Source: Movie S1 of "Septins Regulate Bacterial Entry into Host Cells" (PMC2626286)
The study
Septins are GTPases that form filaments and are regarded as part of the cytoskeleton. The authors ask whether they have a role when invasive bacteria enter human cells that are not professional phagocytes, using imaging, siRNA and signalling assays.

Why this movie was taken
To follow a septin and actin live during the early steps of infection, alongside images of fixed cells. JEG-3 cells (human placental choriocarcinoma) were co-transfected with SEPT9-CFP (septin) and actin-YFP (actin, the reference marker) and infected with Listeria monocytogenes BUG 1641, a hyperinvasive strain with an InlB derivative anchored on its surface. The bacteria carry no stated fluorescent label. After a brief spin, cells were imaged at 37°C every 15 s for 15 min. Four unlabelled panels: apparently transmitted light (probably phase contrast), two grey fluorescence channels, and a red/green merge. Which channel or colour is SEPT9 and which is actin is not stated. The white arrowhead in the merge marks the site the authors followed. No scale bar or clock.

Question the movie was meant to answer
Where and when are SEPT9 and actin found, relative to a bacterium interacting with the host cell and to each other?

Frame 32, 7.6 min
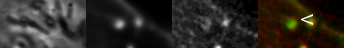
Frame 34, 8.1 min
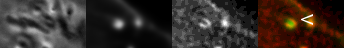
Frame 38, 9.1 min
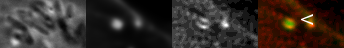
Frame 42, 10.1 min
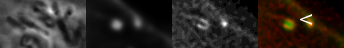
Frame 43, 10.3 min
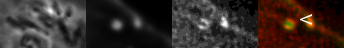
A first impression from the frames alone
Concentric order: a mottled-reporter sleeve outside a filled smoother-reporter core. Seen in frames: the mottled reporter forms an arc, a near-closed ring at 8.1 min, then two bands parallel to the rods, while the smoother reporter is a filled, rounded focus inside. A phagocytic cup made of one mixed coat would put both proteins in the same hollow shell around the bacterium. Here they are separated, and the ring appears after the core is already bright. Inference: actin could be a plug or pedestal beneath the attached bacterium with septin as a collar at its rim, or septin could be excluded from dense branched actin and pushed to its edge. Widefield blur could also fill a hollow actin cup, so the core's filled shape is less secure than the ring.

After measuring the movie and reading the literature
Septin collar lies outside one actin spot
At one of four actin spots in this cell, septin forms an open collar about 7 pixels across outside a narrower actin spot for about two minutes, which is the septin collar that the authors themselves report.

Septins are filament-forming proteins that gather where Listeria enters cells. The first reader saw a septin sleeve outside a filled actin core at the inner of the two marked sites.

What cannot be tested comes first: the movie has no depth and no bacterial label, and no second movie has septin. The ring occurs at one of four actin foci; the other three have septin but never a ring.

At that one site the ring is real. The red channel is the mottled panel, taken as SEPT9 because the authors describe its collars here. In frames 37-45 septin is brighter around the actin centre than in it, beyond random positions in nine of nine frames, or seven of nine with other channel alignments. Other frames in the claimed span are weaker. Averages show a U of two bands about 7 pixels apart, open along a dark rod.

Simple artefacts do poorly. Misalignment is too small. Subtracted actin signal or FRET should hollow septin equally at equal actin; it does not, although hollowness does rise with actin overall and this site has the brightest actin. The three filled foci show that the channel does not make rings by itself.

The filled core is not established. Actin is narrower than septin, and septin's own shape, blurred, fits it about twice as badly as a plain spot; but a small hollow actin ring fits as well as a disc. So septin lies outside actin in projection; plug or cup is undecided.

The reader's "ring appears after the core is bright" holds for the ring, but septin itself rises with actin or within about two frames. It peaks and falls about 0.5-1 minute later, under two backgrounds and relative to the neighbouring septin spot. Whether a filled patch truly opens into the ring is uncertain, because the early signal is noisy.

The paper reports the core of this. It says septins form collars next to actin enriched at the pole, cites this movie, and counts collars at 75% of actin-positive bacteria in these cells. Fixed cells show septin along Listeria, and two septin lines with an actin cap for Shigella. A review places septin rings at the base of the Listeria cup. At vaccinia virus septin leaves as actin accumulates, independently of Arp2/3, so branched actin as the cause should not be assumed.

Verdict: a genuine collar at one site, already in the source paper. Only its timing is unreported there, from a single event.

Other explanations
1. Channel shift, about 5%. Outer-site B-A offset is mostly (+0.5 y, +0.8 x) px, reaching 1.6 px in a few frames; far less than the 3.5 px rim radius, and a shift cannot make two bands. Against me: two of nine frames lose significance with other shifts.
2. Actin bleed-through over-subtracted from CFP, or FRET quenching of CFP, under 10%. Against me: rim minus centre does rise with actin overall (rho 0.49, p=0.008), and the ringed site has the brightest actin of the four (about 190 against 174 or less). Against the rival: at matched actin 150-187 it is -0.29 to 0.06 on the rise and 0.55-0.84 on the fall, is still 0.43 at f45 with actin halved, and foci with actin 120-174 never hollow.
3. Noise or sharpening of B (negative noise correlation at lag 4), about 3%: three filled foci in the same channel.
4. One identical hollow coat with actin blurred, about 10%. Septin-shaped actin fits poorly (rms 8.2 at blur 3.75 px; about 14 at the 1.75 px blur calibrated on the outer site), but that calibration assumes equal shapes there. A smaller hollow actin cup nested inside septin fits as well as a filled core.
5. Septin pushed out by dense branched actin, about 20% as a mechanism (overlaps the best explanation). For: the rim forms at the actin peak. Against: it stays hollow while actin halves, and three actin-bright foci keep septin in the centre. Untested.
6. Septin loop at toxin-damaged membrane (PMC11387490), about 5%; no damage marker.

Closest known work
Nearest: PMC2626286 (source, opened): same collar, same movie. Left as new: only the timing at one site.
PMC5104955 (review, opened): septins form ring-like structures at the base of the Listeria cup in response to actin polymerisation; SEPT2/SEPT11 collars at macrophage cups (citing Huang 2008). Same geometry; the passages read give no live order.
PMC2291437 (Huang 2008): tried, not in the open collection.
PMC6080921 (vaccinia, opened): septin comes first and is lost as actin accumulates, by formin and dynamin, not Arp2/3. Here the order is the reverse: septin outlasts actin.
PMC11387490 (opened): septin knobs and loops with cortical F-actin after listeriolysin damage; septin and actin intertwined there.
PMC3921150, PMC3551664 (abstracts only): podosome actin core with plaque-protein ring; not septin.

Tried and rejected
Channel offset, bleed-through/FRET, noise and a septin-shaped blurred actin coat were each measured. My first draft counted two sites; two more actin foci were then measured and show no ring. It also said septin "hollows" from a filled patch; with the early signal noisy, arc-like in images and close to a bright neighbour, this is now a weak statement. The decay lag, tentative before because B is rescaled, held when septin was divided by the outer septin spot, which assumes that spot is steady. The filled core was dropped. A Gaussian fit failed at f54, when the inner core had vanished. Searches on EPEC pedestals, phagocytosis and podosomes gave no live septin-collar order.

